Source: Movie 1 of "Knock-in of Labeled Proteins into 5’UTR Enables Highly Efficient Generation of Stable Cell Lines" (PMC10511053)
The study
The authors use CRISPR/Cas9 to insert the coding sequence of a tagged protein into the 5'UTR of its own gene in cultured mouse cells, so that the endogenous promoter drives it, and examine the resulting cell lines.

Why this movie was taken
It tests the use of one such line for live imaging. The cells are NIH/3T3 mouse fibroblasts with Arl13b-Venus knocked into the Arl13b locus. Arl13b is a widely used marker of the primary cilium, a thin protrusion of the cell surface several micrometres long and about 200 nm wide; Venus is a yellow fluorescent protein. Cells were grown to confluence in a glass-bottom dish, and cells having a primary cilium were filmed with no drug treatment mentioned. There is one panel, in greyscale: brighter means more Arl13b-Venus. No other structure is labelled. Confocal microscope, 60x oil lens, one image per minute for about 1.5 h; the printed clock runs from 0 to 91 min. No scale bar is visible in the frames shown.

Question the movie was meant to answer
How do the Arl13b-Venus signal and the labelled cilia appear over about 1.5 h of repeated imaging, in brightness, distribution, shape and position?

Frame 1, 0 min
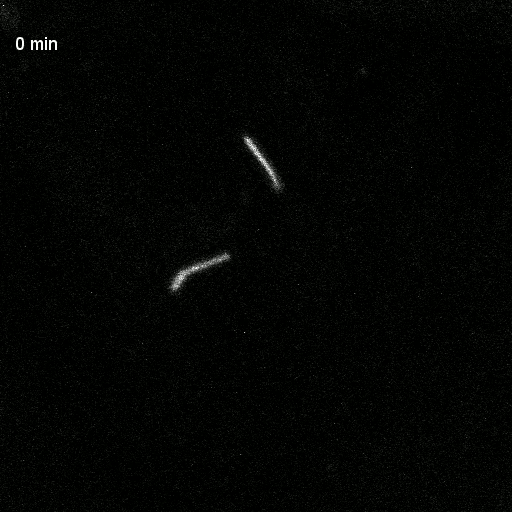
Two primary cilia, probably from two neighbouring fibroblasts since each cell normally builds only one, stand assembled and loaded with Arl13b-Venus. In quiescent cells such as confluent fibroblasts, the mother centriole docks at the plasma membrane as a basal body and templates a microtubule axoneme, which intraflagellar transport extends and maintains. Arl13b, a lipid-anchored small GTPase, is held in the surrounding ciliary membrane, where it supports ciliary protein traffic and Hedgehog signalling; the transition zone at the base helps keep that membrane distinct from the cell surface.

Here Arl13b-Venus fills each cilium along its length while the cell bodies are almost dark, so the protein is strongly concentrated in the cilia even when made from its own promoter. One cilium is nearly straight; the other bends sharply near one end, where its signal is broader, perhaps because that segment tilts out of the focal plane. Without a basal body marker, base and tip cannot be told apart.

The movie asks whether this endogenous-level label survives imaging every minute, and whether the cilia keep their length, bend or move. Signal loss could mean bleaching, Arl13b leaving, or a cilium shortening or leaving focus; later frames must separate these.

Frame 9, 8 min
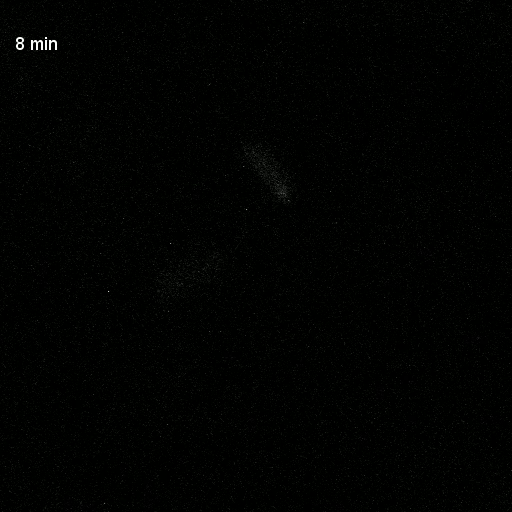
The two cilia most likely remain intact and loaded with Arl13b-Venus, but leave the focal plane. Their signal holds through 3 min, then both dim together by 8 min into broad, faint streaks of nearly full length. Bleaching or Arl13b exit should dim a cilium without widening it, and disassembly should shorten it, so focus drift or a shared vertical movement of the cell layer fits better; some bleaching could be hidden underneath.

The fading is uneven along each cilium. The ends that were broad at the start, the bent end of one cilium and one end of the straight one, later stay sharpest or brightest. That supports the earlier guess of tilt: each cilium probably slopes through depth.

The bent cilium also changes shape, its kink easing into a smooth arc by 1 min. Primary cilia generally lack the motors for beating, so this is probably elastic recoil of the axoneme or forces from fluid or the cell, although changing focus may contribute.

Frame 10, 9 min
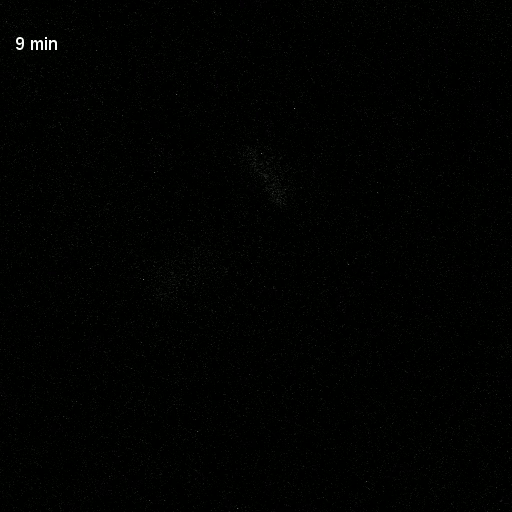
The two cilia probably still stand at full length with Arl13b-Venus in their membranes, and continue to slip out of the focal plane. Both dim further in this one minute, yet each remains a broad, faint streak with nearly the same length, place and orientation as at 8 min. Neither is visibly resorbing or shed. In kidney epithelial cells, gradual resorption shortens a cilium by only about 0.02 to 0.03 µm per minute, while loss of a whole cilium, the commoner route there, is complete within about 90 s (PMC6699714). A shed cilium should leave no streak in place, and both streaks remain.

The unchanged lateral positions suggest that the cells are not crawling and that the displacement is mainly in depth. The cilium that was already more blurred remains the fainter and more diffuse, so the two probably sit at different heights above the dish.

Bleaching or Arl13b exit cannot be excluded as a contributor, because a signal this close to noise says little about protein amount. Recovery of a sharp, bright cilium would show that most of the label had persisted.

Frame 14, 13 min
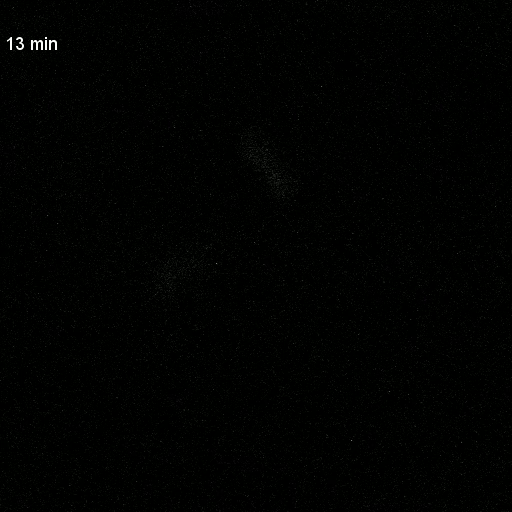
The two cilia most likely persist with Arl13b-Venus in their membranes, still out of focus, and show no clear biological change over these four minutes. Both remain broad, faint streaks at 13 min, in nearly the same places and orientations. Neither shortens progressively, so there is still no sign of axoneme resorption. Small differences in outline, including the sharper cilium looking slightly longer and wider, are within what blur and noise can produce and do not show growth.

The signal weakens slightly around 11 to 12 min and is no fainter at 13 min than at 9 min. The steep loss of the first minutes has therefore levelled off, which fits a focal offset that has roughly settled. Rapid, continuing bleaching or steady Arl13b exit would be expected to keep lowering the signal, so both become less likely as the main cause. Slow bleaching could still be hidden, and only a return to focus would show how much label remains.

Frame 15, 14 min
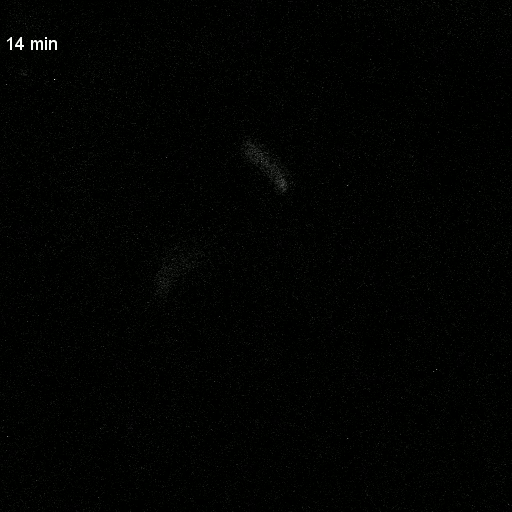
Both cilia have kept much of their Arl13b-Venus and are moving back toward the focal plane. Within one minute they brighten together, and the sharper one also narrows to a better-defined rod, while their places and orientations barely change. New Arl13b entering the cilia would not make a blurred streak thinner, and bleached Venus would not be expected to recover this way in two cilia at once. This partial recovery is the test the earlier notes awaited, and it supports a shared shift in depth, from focus drift or movement of the cell layer. Some bleaching remains possible, as the signal is still weak.

The sharper cilium looks slightly shorter than at 13 min, probably because its blurred margins have shrunk rather than because its axoneme is resorbing. It is brightest at one end, consistent with tilt. Both cilia now look gently curved, but blur may have hidden that shape, so new bending cannot be claimed. The other cilium stays broad and faint, probably still farther from focus.

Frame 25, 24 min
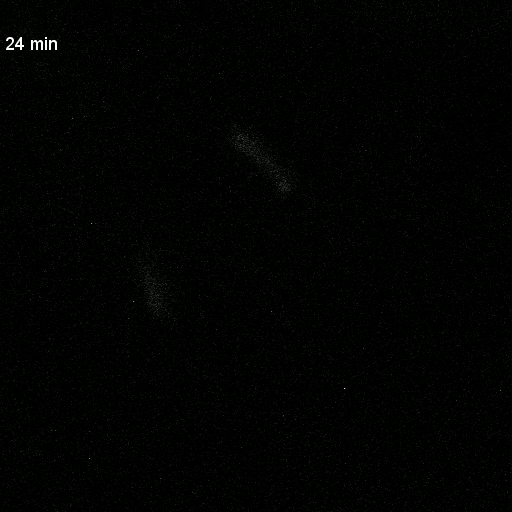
Both fibroblasts keep their cilia loaded with Arl13b-Venus, and in focus the cilia prove flexible. They sharpen and brighten from 15 min, peak near 19 to 20 min, then blur again by 24 min. The faint haze of the cell bodies rises and falls with them, so the focal plane has moved toward the cells and away again. The earlier suggestion that the focal offset had settled was premature. Much of the label survives, although slow bleaching remains possible.

The sharper cilium curls at its lower end, from a gentle curve at 16 min to a hook at 19 to 21 min that opens slightly at 22 min. Its neighbour swings its upper part toward the opposite side, mostly between 14 and 18 min, while its lower end moves less than half as far. The upper third lags behind, bent back toward its old direction most strongly at 20 min, and straightens by 22 min. The cilium still points the new way at 24 min, so focus alone cannot explain the turn. The less mobile end may be the anchored base. Fluid motion or cytoskeletal forces at the basal body probably drive these movements. Neither cilium clearly shortens or grows.

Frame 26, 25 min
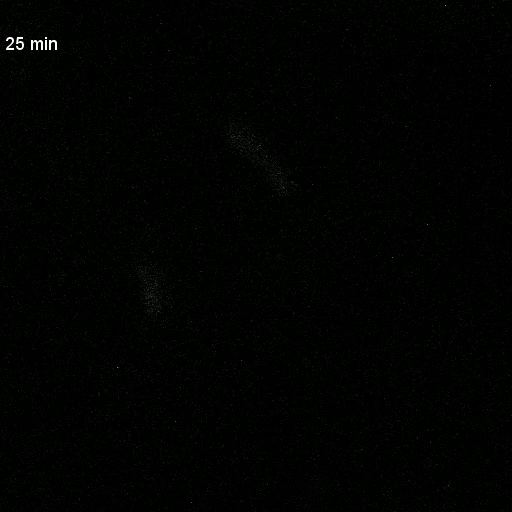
Both cilia most likely persist with Arl13b-Venus in their membranes while slipping farther from the focal plane. Over this minute they dim together and the better-defined cilium broadens, especially at its upper end, which probably now lies farther from focus than the rest. Bleaching or Arl13b exit alone would not widen the signal, although either could contribute to the dimming.

The neighbouring cilium keeps the orientation it reached after its swing, so that turn has lasted rather than sprung back. Its upper part has nearly faded into the noise and its lower part is now the clearest, which makes it look shorter. A faint trace still extends upward, so tilt through depth explains this better than axoneme resorption. The slight sideways shift of its lower end is within the blur. No new bending, growth or shortening can be claimed in this interval.

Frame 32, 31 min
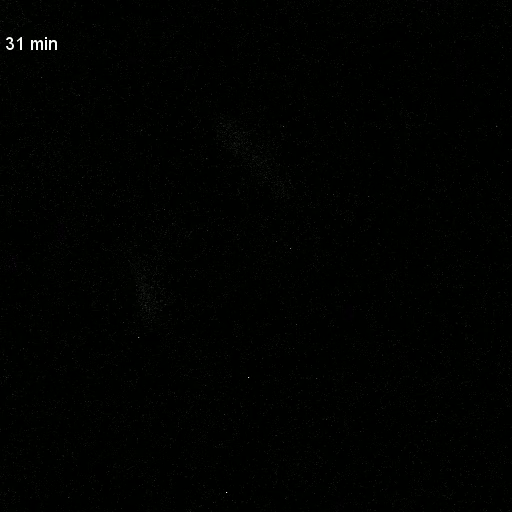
Both fibroblasts most likely keep full-length cilia loaded with Arl13b-Venus, still out of focus. The cilium that had been better defined dims and widens most, reaching its faintest around 28 to 30 min, while its neighbour fades less and is now at least as clear. A shared shift in depth with the two cilia at different heights can explain this; bleaching or Arl13b exit might add to the dimming but would not widen a cilium.

In the fainter cilium, the lower, previously hooked end fades first and the upper end stays clearer at 26 to 27 min, which weakens the 25 min suggestion that its upper end was the part farther from focus. By 31 min it is slightly better defined along nearly its former length, and the neighbour's upper part is visible again. Neither therefore shows progressive resorption. Both hold their places and orientations, so the neighbour's earlier swing persists and no new bending can be claimed.

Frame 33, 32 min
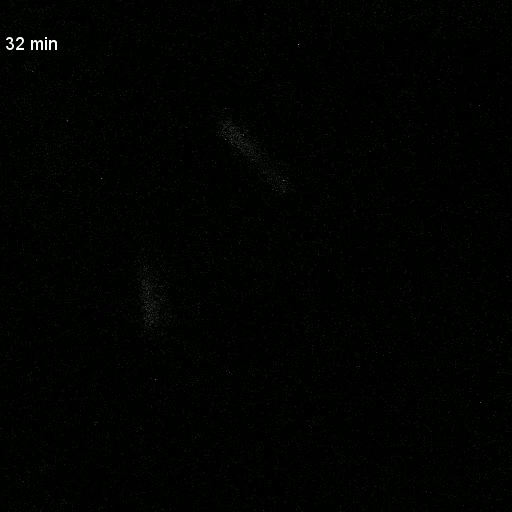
Both cilia still hold Arl13b-Venus along most of their length and are starting back toward the focal plane, for the second time in the movie. They brighten together within this minute, and the cilium that had faded most also narrows into a better-defined rod, strongest toward its upper end. Delivery of new Arl13b could brighten a cilium but would not make it thinner, so a shared shift in depth again fits best. This means that much of the fading from 25 to 31 min was reversible. Some permanent bleaching remains possible, because the signal is still weak.

The lower end of that cilium, previously hooked, is visible again, so its earlier fading was not lasting resorption. Whether the hook persists cannot yet be read through the blur. The neighbouring cilium stays broader and looks slightly more upright, but this difference is within the noise. Neither cilium clearly moves, grows or shortens.

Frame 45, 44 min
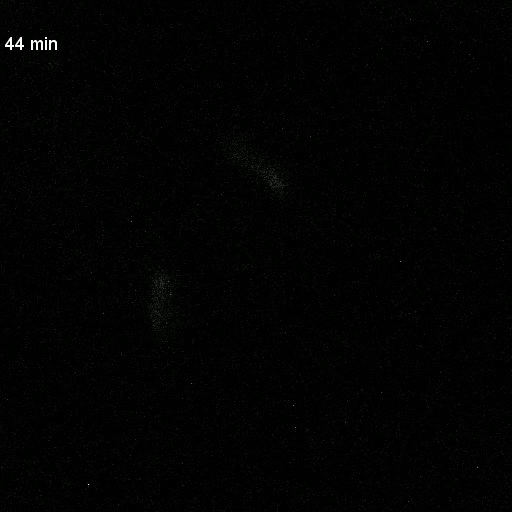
Both fibroblasts keep their cilia loaded with Arl13b-Venus through an incomplete approach to the focal plane. The cilia brighten and narrow together to 36 to 38 min, then blur again by 44 min, so part of the earlier dimming was reversible. At best the formerly hooked cilium regains only about 40% of its 19 min signal and remains about twice as wide, and the cell bodies' haze also returns only partly. The plane therefore probably turns back before reaching the cilia, and the missing signal cannot be read as bleaching. In this cilium the upper end was stronger at 32 min and the lower end is stronger now, which fits a changing tilt in depth.

Shapes can be read only coarsely. The formerly hooked cilium shows just a slight bend at its lower end at 36 min. The hook may have relaxed or may now point along the viewing axis. The neighbour leans at 36 min but stands upright by 38 min, its upper part moving more than its lower end. That again suggests pivoting, probably passive, so its earlier turn was not permanent. Neither cilium progressively shortens from 34 to 42 min, so resorption is not evident.

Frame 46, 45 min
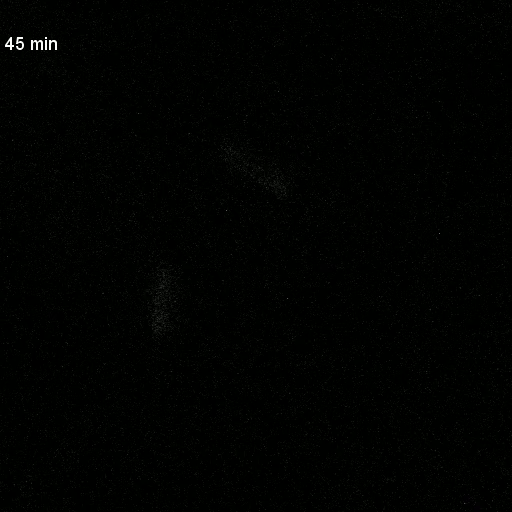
Both fibroblasts most likely keep their cilia at full length, with Arl13b-Venus still in the membrane, as they slip farther from the focal plane. The formerly hooked cilium dims most in this minute. The stronger signal at its lower end at 44 min fades, leaving a broad, nearly even streak of about the same length. That fits the plane moving past the last part of a tilted cilium still near focus. Resorption from that end should have shortened the streak, and bleaching would not be expected to act so abruptly on one end, although slow bleaching may add to the dimming.

The neighbouring cilium fades little and is now the clearer of the two, as it was by 31 min, which again suggests that the two sit at different heights. It stays upright and in place, so its return from the earlier lean has lasted. No new bending, growth or shortening can be claimed through this blur.

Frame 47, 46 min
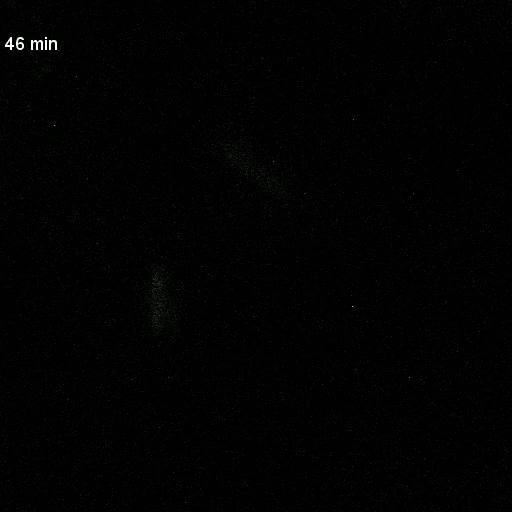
Both cilia most likely persist at nearly full length with Arl13b-Venus in their membranes, and change little while far from focus. Only the lower part of the formerly hooked cilium dims clearly this minute; its upper two thirds keep their signal, place and orientation. Bleaching or Arl13b exit should not single out one end within a minute, so a small change in depth or tilt at that end fits better. Resorption from that end cannot be ruled out from this single weak image.

Its upright neighbour keeps nearly the same signal and width, and is now clearly the brighter of the two. This again suggests that the cilia sit at different heights.

The neighbour's upper part lies slightly to one side of its 45 min position, while a faint haze flanks its lower end on the other side. This could be a small pivot, like its earlier swings, but the shift is smaller than the blur and needs later frames to confirm it.

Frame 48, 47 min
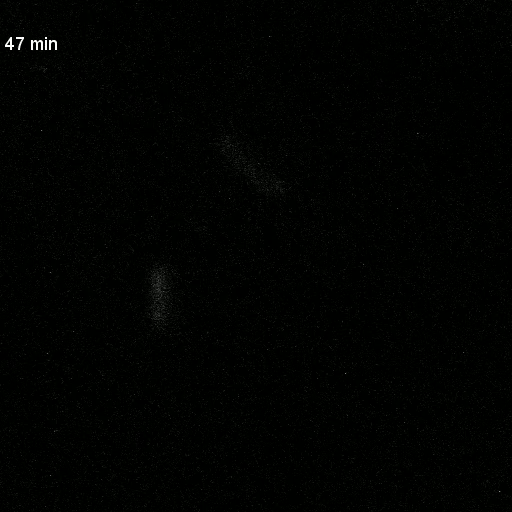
Both cilia most likely stay at full length with Arl13b-Venus in their membranes, and both begin to recover signal this minute. The formerly hooked cilium brightens along its length, and its lower end, the part that dimmed at 46 min, is visible again, so that loss was not lasting resorption. The upright neighbour gains more, its signal rising by well over half, while its width hardly changes.

The faint haze of the cell bodies rises in the same minute. A small shift of the focal plane back toward the cells therefore explains the shared recovery better than delivery of new Arl13b, which would not brighten the cytoplasm and both cilia together. Bleaching would not reverse this way.

The neighbour's upper part moves no farther to the side, so the possible pivot remains unconfirmed. The lower end of the formerly hooked cilium looks slightly flattened relative to its shaft, perhaps a gentle bend, but blur is too great to say that the hook is returning.

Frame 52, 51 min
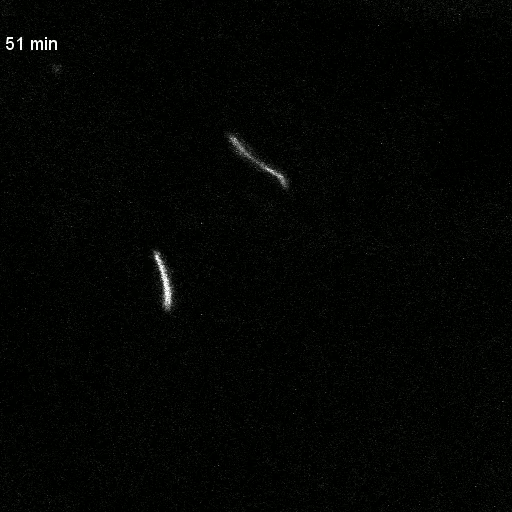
Both fibroblasts still keep their cilia loaded with Arl13b-Venus after 51 minutes of imaging, and both return to sharp focus for the first time since about 20 min. The recovery is slow through 48 min, then steep from 49 to 51 min, as both cilia and the cell bodies' haze brighten together. A shared depth shift fits best, and bleaching has not removed most of the label.

The formerly hooked cilium sharpens first at its lower end, consistent with tilt. That end is bent at 50 min, giving an S shape that eases by 51 min, so the axoneme is flexing again, probably passively. Traced along its curve, this cilium is about a fifth longer than when last sharp at 19 to 20 min. It may have grown while out of focus, or laid down a segment that had pointed along the viewing axis; one plane cannot tell.

The upright neighbour leans and bows slightly. Between 49 and 50 min it also shifts by about a fifth of its length along its axis, while the other cilium stays in place. Stage drift therefore cannot explain this, though changing tilt may contribute. It weakens the earlier idea that the neighbour's lower end is fixed in position.

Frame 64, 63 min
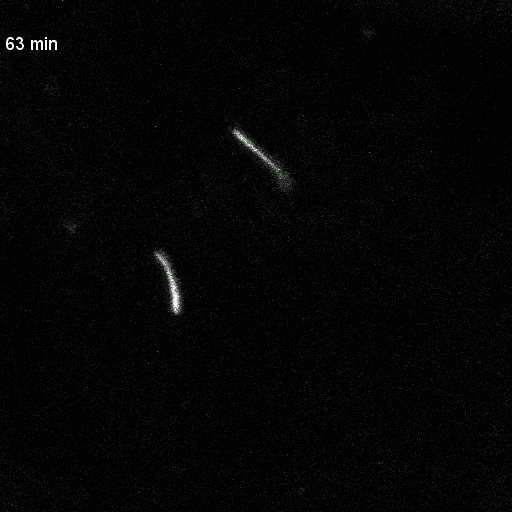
Both cilia keep their Arl13b-Venus as the focal plane dips the other way, toward the cell bodies. They blur from 53 min and are broadest near 56 to 57 min, but the cells' haze stays strong and a perinuclear compartment beside the formerly hooked cilium shows up clearly; in earlier blurs the haze almost vanished. Both cilia then sharpen to 61 to 63 min, regaining about 90% or more of their best 52 to 53 min signal, so bleaching is modest at most and resorption is not evident.

During this dip the neighbour's lower end and the other cilium's upper end stay clearest. Those ends therefore lie nearest the cells and are probably the bases. The neighbour's lower end still shifts slightly sideways from 51 to 63 min, so the base itself may move with the cell.

The axonemes also flex. The neighbour, nearly straight at 53 min, bends in its upper third by 59 to 62 min, and relaxes into a smooth arc by 63 min. The formerly hooked cilium loses its S shape. Its lower end remains blurred at 63 min, so it may hide a bend. Fluid or cell forces on passive axonemes probably drive these changes.

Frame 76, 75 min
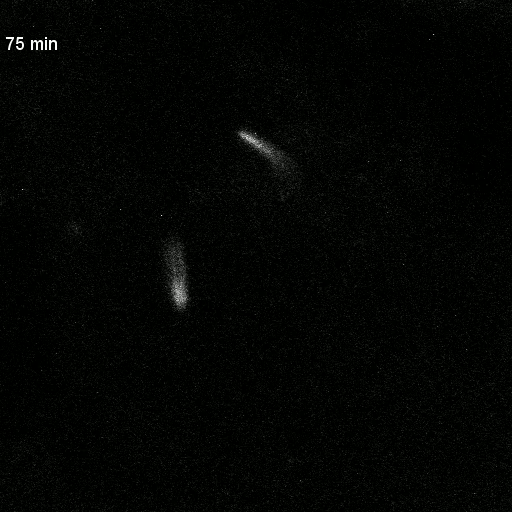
Both cilia keep their Arl13b-Venus and continue to flex before blurring again. The formerly hooked cilium's lower end comes into focus by 65 to 68 min as the cells' haze dips slightly, and shows a bend there that persists at 69 min, bearing out the suspicion at 63 min. The neighbour bends its upper third repeatedly and always toward the same side: more at 64, 67 and 69 to 70 min, less at 65, 68 and 71 min. Such recurrence does not by itself show beating. Primary cilia are generally treated as passive beams, moved by outside forces and by actin-driven motion of the basal body (PMC7105448). One image per minute may also miss or distort faster motion, so neither rate nor cause can be read.

From 71 to 75 min, the hooked cilium's lower end and the neighbour's upper end blur while their opposite ends stay brightest. The cells' haze is strong again, so the plane has moved back toward the cell bodies. The two flexing ends therefore lie farther from the cells and are probably the free tips. This adds support for the neighbour's lower end as its base. Graded loss with widening fits tilt, not resorption or uniform bleaching.

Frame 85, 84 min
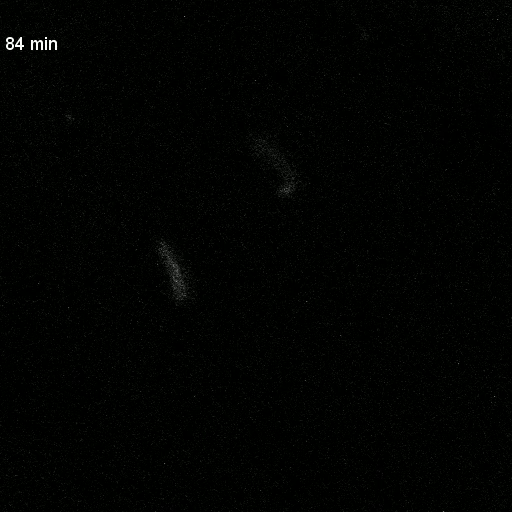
Both fibroblasts still hold Arl13b-Venus-loaded cilia, which pass through focus again and flex. They sharpen together to 79 to 80 min, when the neighbour is bright along its whole length, so bleaching has not removed most of the label. The fading to 84 min comes with broadening and with loss of the cells' haze, so the focal plane is now moving away from the cell bodies.

The gradients seen at 75 min reverse as the plane crosses the cilia. The hooked cilium's upper end blurs from 81 min while its hook stays clearest, and the neighbour's lower end widens by 82 to 83 min while its upper part stays narrow. Both flexing ends therefore lie farther from the cells, as free tips should.

The hook is present again at 80 min and persists, so it may be a lasting curvature. The neighbour's upper third is kinked at 79 to 80 min, but toward the opposite side from its kink at 69 to 70 min. It straightens within a minute, and by 84 min leans back toward the earlier side, while its lower end moves less. That favours a compliant axoneme pushed by fluid or the cell, with the lower end probably its base.

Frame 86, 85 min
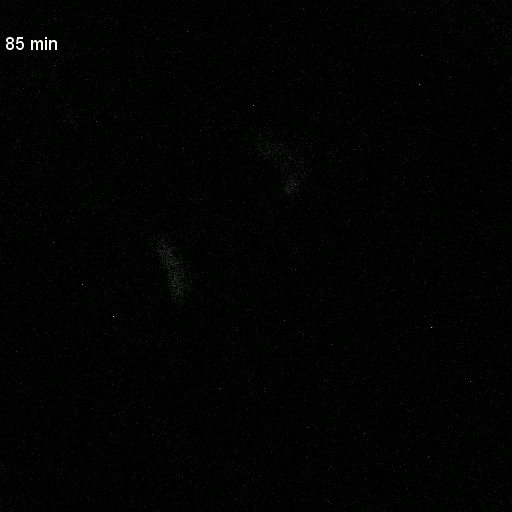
Both fibroblasts most likely keep their cilia at near-full length with Arl13b-Venus in the membrane, and both slip farther from the focal plane. Each cilium loses about two fifths of its signal within this minute, and the faint haze of the cells fades with them, so another shared depth shift fits better than bleaching or Arl13b exit.

The hooked cilium is the fainter of the two. Its ends remain as weak patches and the shaft between them is dimmer but still above noise, a pattern that resorption from one end would not produce. An axoneme curved in depth could explain it. Its hook looks less turned, which blur alone could cause, so straightening cannot be claimed.

The neighbour keeps its new lean, so that turn has lasted at least a minute. Its length and place hardly change, and no new bending can be claimed.

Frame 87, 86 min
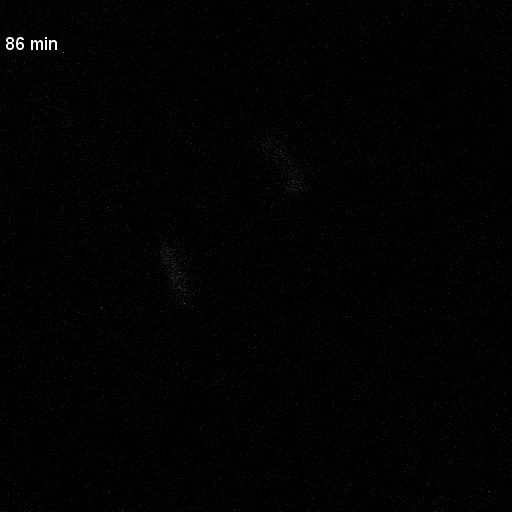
Both cilia most likely remain near full length with Arl13b-Venus in their membranes, but stay far from the focal plane. The upright neighbour dims slightly further this minute and its edges become more diffuse, while its length and lean hardly change. Its turn has therefore lasted, and there is no sign of resorption from either end. Blurring with loss of signal again fits depth better than bleaching or Arl13b exit, though either could add to it.

The hooked cilium does not clearly fade further. Faint signal links its two ends more evenly along the shaft, strongest at the lower end, so the dip in the shaft at 85 min was probably a brief focus or tilt effect rather than a break in the Arl13b-containing membrane. Whether its hook persists cannot be read.

Both cilia may have shifted slightly to the same side. That would suggest movement of the dish or cell layer rather than separate ciliary motion, but the shift is smaller than the blur.

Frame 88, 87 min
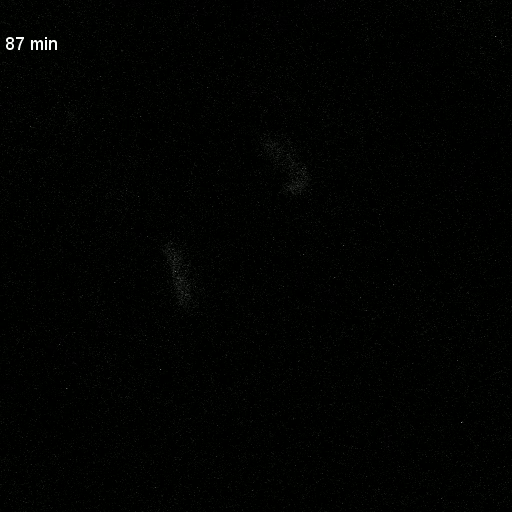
Both fibroblasts most likely keep near-full-length cilia with Arl13b-Venus in the membrane, and the fading of the last few minutes has paused or slightly reversed. The hooked cilium gains most: its shaft is now continuous, and its lower end can again be seen turning back to one side. The hook therefore probably persisted through the blur, so its less turned look at 85 min was more likely lost focus than straightening, although a brief relaxation and return cannot be excluded. This supports the idea of a lasting curvature in that part of the cilium.

The upright neighbour keeps its length and its recent lean, with a slightly clearer shaft. It may stand a little more upright, but by less than the blur. The possible shared sideways shift at 86 min does not clearly continue. A small return toward focus explains both cilia best; delivery of new Arl13b is not needed, and neither cilium shows resorption.

